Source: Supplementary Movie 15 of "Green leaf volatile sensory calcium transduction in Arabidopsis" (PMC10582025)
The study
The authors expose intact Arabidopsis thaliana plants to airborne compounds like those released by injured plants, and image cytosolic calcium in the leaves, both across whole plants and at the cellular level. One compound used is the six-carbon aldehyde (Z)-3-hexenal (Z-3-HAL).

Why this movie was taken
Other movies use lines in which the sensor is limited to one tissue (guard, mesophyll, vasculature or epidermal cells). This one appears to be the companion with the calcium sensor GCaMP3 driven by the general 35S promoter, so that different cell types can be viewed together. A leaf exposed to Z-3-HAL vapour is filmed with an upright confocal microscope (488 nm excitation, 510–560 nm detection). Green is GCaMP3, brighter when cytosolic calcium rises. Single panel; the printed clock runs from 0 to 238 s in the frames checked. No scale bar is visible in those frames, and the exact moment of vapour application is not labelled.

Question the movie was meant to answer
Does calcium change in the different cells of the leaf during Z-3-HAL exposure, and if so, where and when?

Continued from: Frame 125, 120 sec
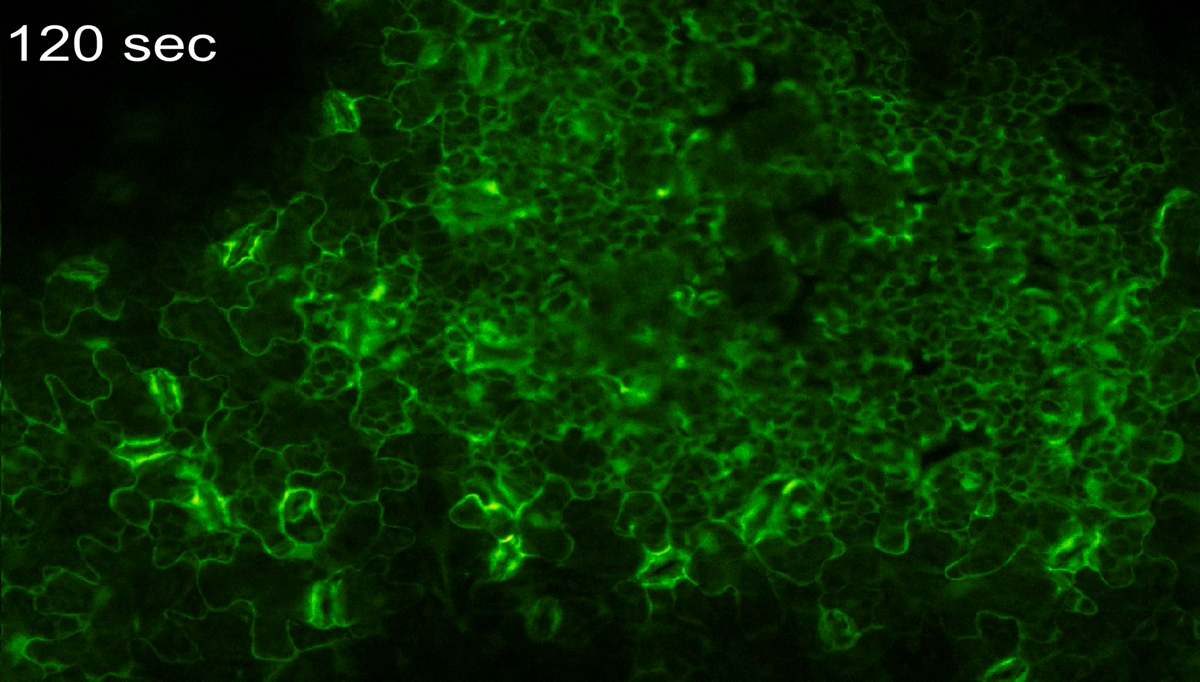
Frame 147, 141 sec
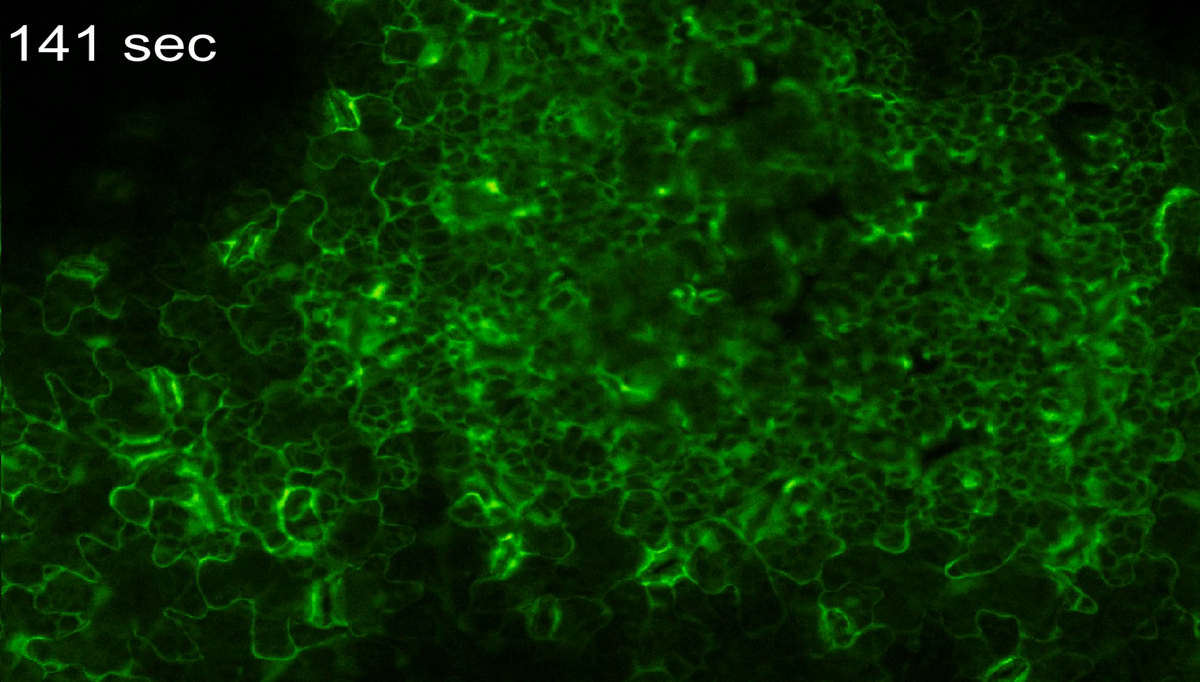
The leaf passes its overall calcium peak in this interval. Summed over the field, GCaMP3 is highest at about 132 seconds, roughly four times the resting level. Many mesophyll areas crest between about 125 and 135 seconds and are already edging down by 141, while most pavement outlines keep rising and crest nearer 140. The order at the top thus puts much of the mesophyll slightly ahead of most of the epidermis.

The latest strong rise is in the epidermal cells encircling the stoma whose guard cell responded first of all: their borders brighten by up to two fifths and a neighbouring cell's rounded outline emerges. Early guard cells therefore do not make their own neighbours early, which again speaks against a signal handed outward from them. The small cell wedged against another stoma has passed its peak and begins to fade.

Most guard cells in focus lose a tenth to a fifth, while the outermost marginal pairs gain. Stomata blur where mesophyll sharpens beneath them and sharpen at the far margin, so a slightly deeper focal plane probably exaggerates both changes.

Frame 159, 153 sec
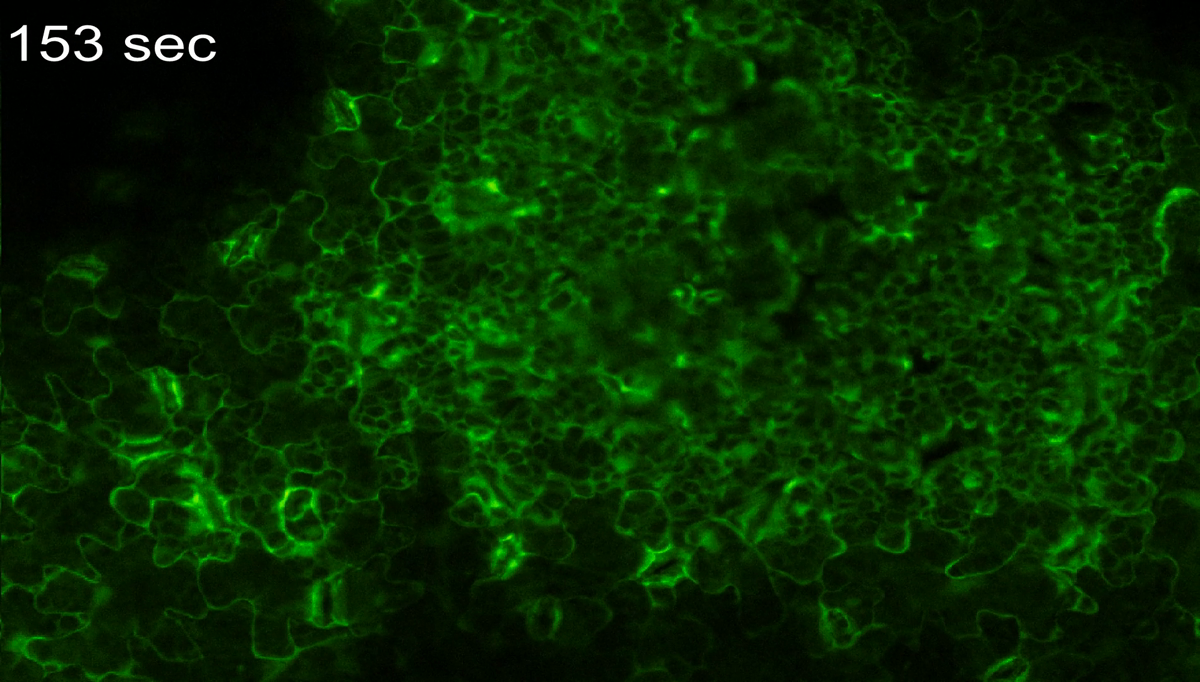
Calcium is now declining across the leaf, so removal by pumps has begun to exceed entry in most cells. Over these 12 seconds GCaMP3 falls by about 5 to 10 percent in mesophyll and by roughly a tenth to a fifth along pavement outlines, with the mesophyll cytosol keeping its pattern around the chloroplast-sized gaps. Guard cells fall by a similar amount, most strongly in the outermost pairs. Under the same illumination the leaf lost only about 2 percent in its first 50 to 60 seconds, so bleaching alone is unlikely to produce a fall of this size, although a brighter sensor may bleach faster.

The small cell wedged against its stoma near the lower edge fades a little faster than the tissue around it, having peaked earlier, so its own calcium is probably being cleared. The epidermal borders encircling the first-responding stoma no longer gain and slip by a little under a tenth, though they remain among the brightest outlines. Recovery thus starts at different times from cell to cell, with no new rise or travelling front.

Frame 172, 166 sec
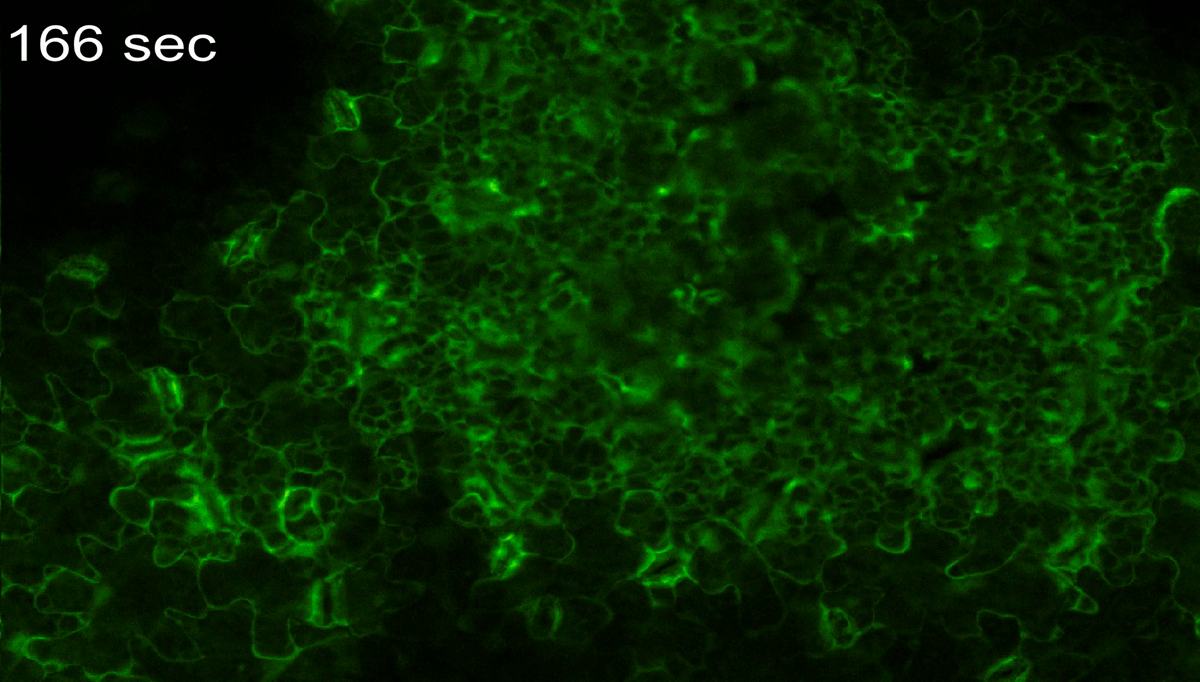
Every tissue is now losing calcium at much the same relative pace, pumps having gained the upper hand throughout the leaf. Over these 13 seconds GCaMP3 falls by about a tenth in the mesophyll, along pavement outlines and in most guard cells alike. The thin mesophyll cytosol around the chloroplast-sized gaps keeps its pattern and sharpness, which makes focus drift a weak explanation.

A few stomata lag, including two close to the mesophyll near the lower edge, which lose only about 5 percent. Guard cells were the first to rise, yet they stay well above rest, so an early response does not bring an early return to baseline here.

The epidermal borders around the first-responding stoma have also begun to fall, by about a tenth. The decline occurs over the whole leaf together, without a front, so each cell is probably clearing its own calcium while the stimulus or the channel opening it caused wanes. A uniform fractional loss is also what bleaching would give, but the nearly steady signal of the first minute suggests bleaching is a minor part.

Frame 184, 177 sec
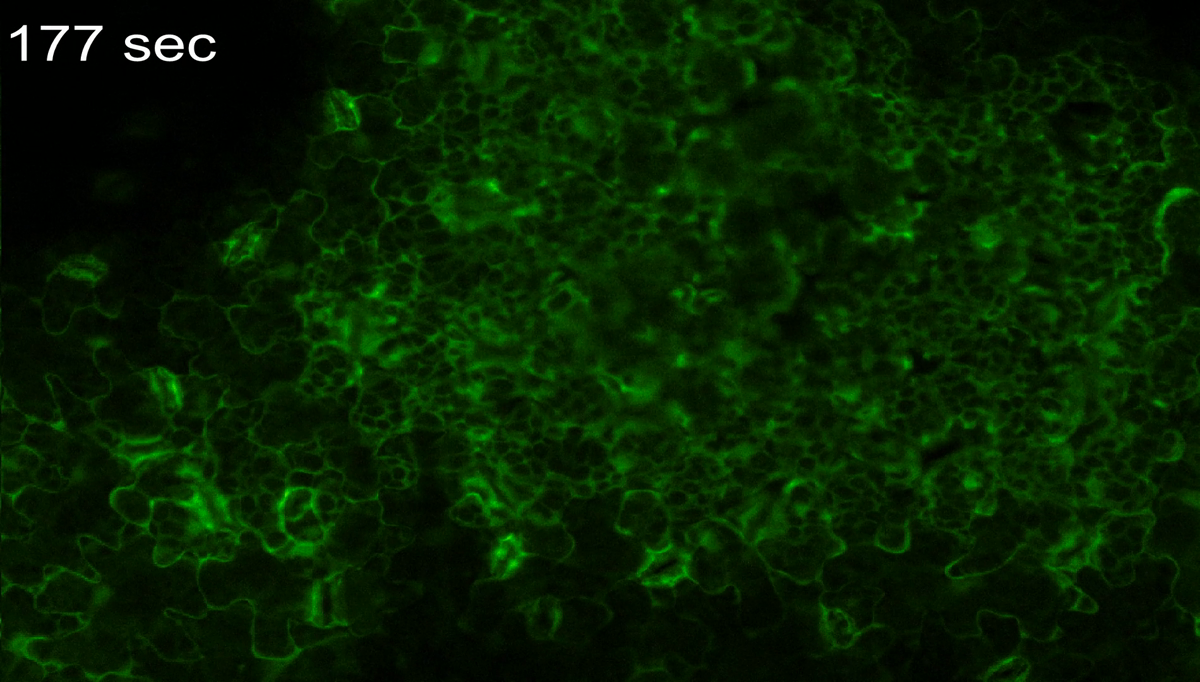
The leaf keeps lowering its cytosolic calcium, slowly and without a break, so removal still exceeds entry by only a small margin. GCaMP3 falls by a further tenth or so over these 11 seconds in mesophyll, pavement outlines and most guard cells, including the epidermal borders around the first-responding stoma. No tissue now recovers distinctly ahead of the others; a few stomata, among them one near the lower edge, lose only about half as much.

The thin mesophyll cytosol around the chloroplast-sized gaps keeps its layout and sharpness, which again argues against focus drift as the main cause. In plants generally, calcium ATPases and proton-coupled exchangers do this clearing, and they can bring calcium down faster than this after a brief pulse. The slow decline could mean that lingering Z-3-HAL keeps some channels open, but the movie does not show vapour level. No cell starts a new rise and no front appears, which still fits each cell clearing its own calcium.

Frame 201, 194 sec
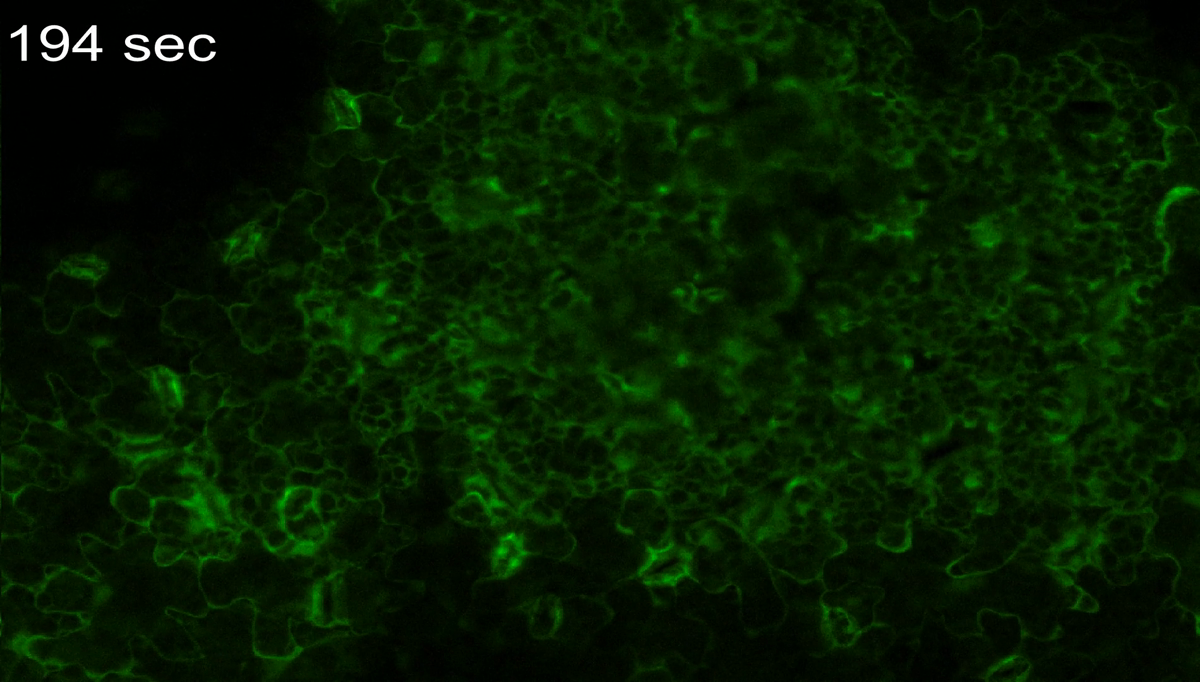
The whole leaf continues to clear cytosolic calcium at a slow, steady pace. Over these 17 seconds GCaMP3 falls by roughly a tenth to a fifth in mesophyll and along pavement outlines, without a step or moving front, while the mesophyll cytosol around the chloroplast-sized gaps keeps its layout. The epidermal borders around the first-responding stoma fall by about an eighth, in line with the rest, so although they peaked last they now recover with everything else.

Many guard cells fall slightly less, by between a few percent and about a sixth, and so stand out more as the tissue around them sinks. Pairs near the lower edge and at the outermost margin are among the slowest. They may be keeping more calcium in their cytosol, but their higher resting brightness also makes them conspicuous. By about this time the field has lost half of its rise, some 55 to 60 seconds after the peak, which is slow compared with the onset and fits pumps working against calcium entry that has not fully stopped.

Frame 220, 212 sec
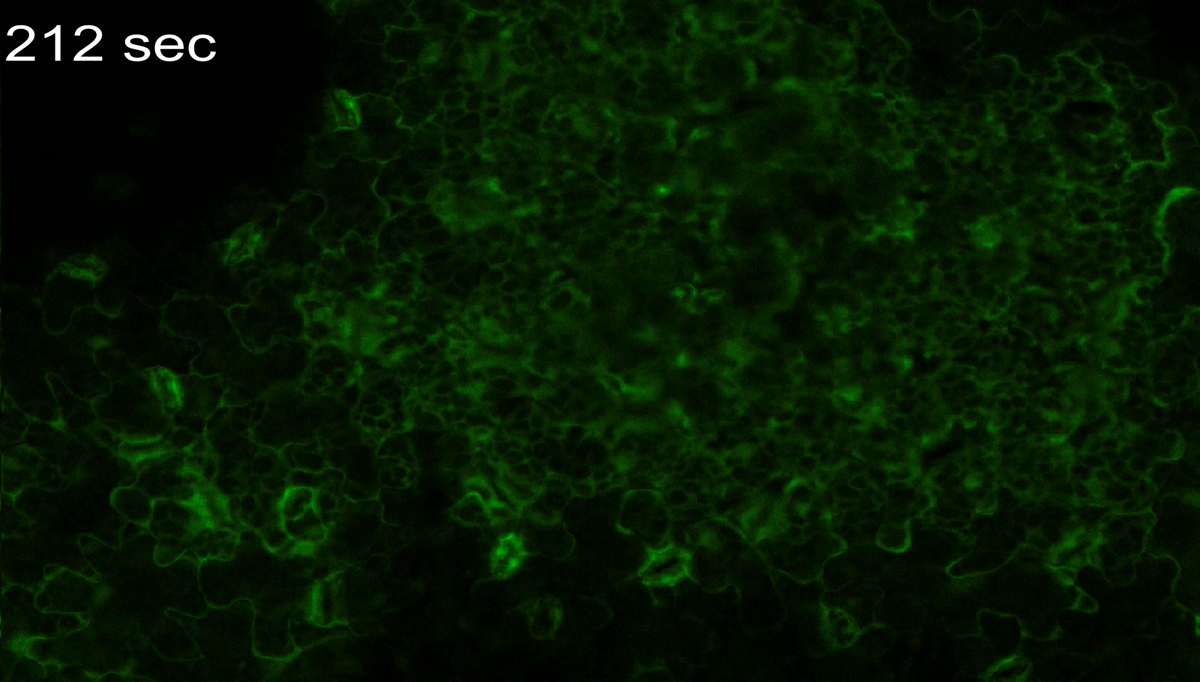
Pavement cells, mesophyll and guard cells all drift down further, consistent with calcium removal still exceeding entry in all three. Over these 18 seconds GCaMP3 falls by about a fifth along the thin pavement outlines and by roughly a tenth to a sixth in the mesophyll cytosol around the chloroplast-sized gaps, with no step, new rise or front. The outermost marginal guard cells lose about a fifth or more, whereas two stomata bordering the mesophyll near the lower edge lose only about a tenth and stay bright, so some pairs are slower to recover.

The tissues that gained most relative to rest, the pavement outlines, are now falling fastest, as expected if each cell is clearing a calcium load of its own. Bleaching would not favour pavement cells in this way, though it may add a little everywhere. The outermost stomata lie on the curved edge of the leaf, where a slight shift in focus could exaggerate their loss. The mesophyll pattern stays recognisable, so focus alone is unlikely to account for the whole decline.

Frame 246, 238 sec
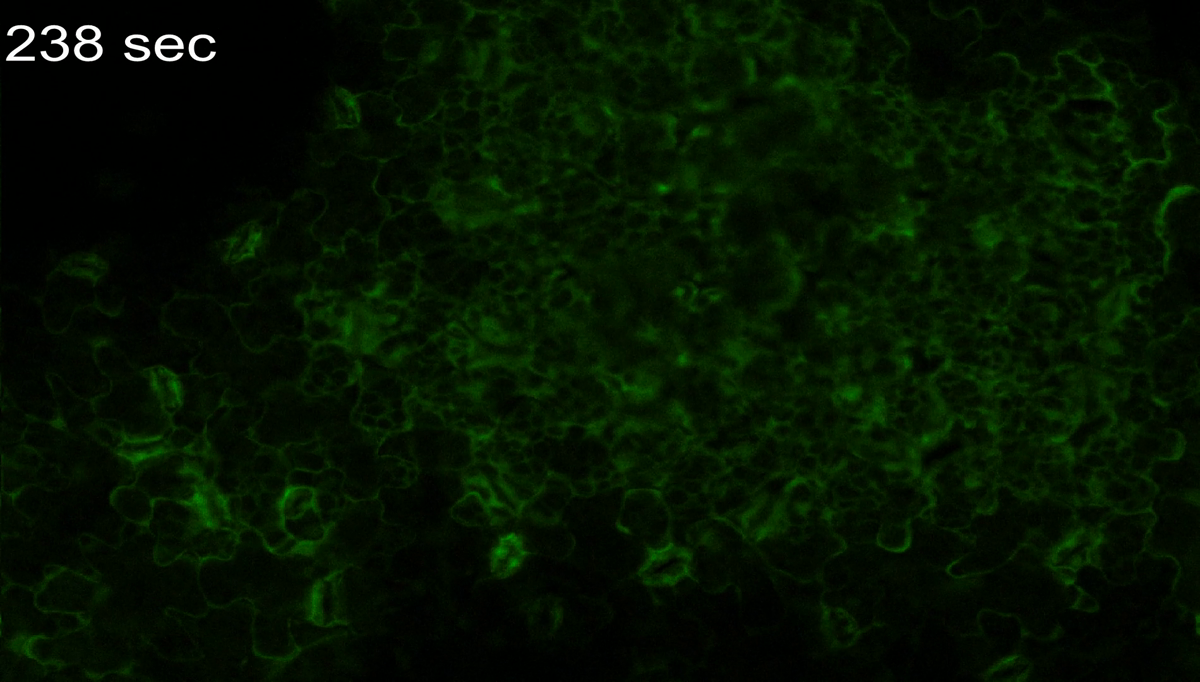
The leaf keeps clearing cytosolic calcium slowly in every tissue, and the movie ends with recovery incomplete. Over these 26 seconds GCaMP3 falls by about a quarter along pavement outlines and in the epidermal borders around the first-responding stoma, and by up to a fifth in mesophyll. The two stomata near the lower edge that had stayed bright now both lose a fifth to nearly a third, and the outermost marginal pairs lose a third, perhaps partly through focus. About a fifth of the leaf's overall rise remains: most pavement outlines are still two to three times their resting brightness, guard cells about 1.2 to 2.6 times, and mesophyll nearer baseline.

Across the movie, guard cells respond first, most of them halfway up by about 74 seconds. Epidermis and mesophyll follow together from about 80 to 86 seconds, reach half height near 103 and peak at about 120 to 145, with a relative rise as large as that of the guard cells in epidermis and somewhat smaller in mesophyll. That order fits Z-3-HAL entering through stomata, the main route known for leaf volatiles (PMC13732224), though the movie does not test it. The long decline probably reflects pumps working against lingering calcium entry.

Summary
Resting leaf cells keep cytosolic calcium low by pumping it into the vacuole, ER and wall space; opening channels raises it and brightens GCaMP3. The leaf was quiet at 30 s. One guard cell rose from about 54 s, its sister 13 to 15 s later, and most other pairs began at about 60 to 70 s and were halfway up by about 74 s. Pavement cells and mesophyll started to brighten at about 80 to 86 s, reached half height near 103 s and crested between about 120 and 145 s. The field as a whole peaked at about 132 s, four times rest. Most guard cells were level from about 90 to 120 s, then fell with everything else. Every tissue then declined at similar relative pace; half of the rise was gone by about 190 s and a fifth remained at 238 s. Bleaching is probably minor, because the field lost only about 2 percent in its first 50 to 60 s, although a brighter sensor may bleach faster. The slow decline probably reflects removal only slightly exceeding entry.

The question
Calcium does change, first in guard cells, then in pavement cells and mesophyll together, about 30 s later at half height. The movie answers this clearly for guard cell priority and well for the later tissues: relative to rest, pavement outlines rise about seven- to eightfold, guard cells three- to eightfold and mesophyll two- to fivefold. The focal plane moved deeper in the central leaf during the first 90 s, so the mesophyll baseline is imperfect, but most of its rise came afterwards, in a pattern that stayed largely in place. The later rise shows no consistent direction across the leaf. In the companion mesophyll line, by contrast, the signal clearly sweeps from one side of the field to the other, so a sweep can occur under this stimulus, perhaps depending on how the vapour arrives. In the companion guard cell line the signal loses about 40 percent of its rise within 30 s of its peak, so the longer plateau here may include light from bright neighbouring tissue. Vapour arrival is unmarked and no untreated control is shown, so absolute delay, causation by Z-3-HAL and entry through stomata remain untested.

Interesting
The first stoma to respond did so in one guard cell, 13 to 15 s before its sister, whereas sisters in most other pairs differed by 4 s or less. Each cell may sense the vapour alone, or the first rise may have been spontaneous. Confidence is high for the delay, low for its cause; longer baseline recording without vapour would separate these.

Epidermal cells differ in timing. One small cell at an edge stoma rose with the guard cells, another beside a lower stoma peaked at about 120 s, and the cells around the first-responding stoma peaked last, at about 143 s. Local dose or sensitivity could explain this better than a signal handed on from guard cells. Confidence is moderate; comparing mutants that cannot open stomata would help.

Guard cells looked broadly filled at 86 s but more thinly outlined, some with clearer pores, by 112 s and later. This could mean redistributed cytosol or changing turgor, but focus drift is an equally good explanation. Confidence is low; z-stacks with a calcium-insensitive cytosolic marker and pore measurements would separate these.

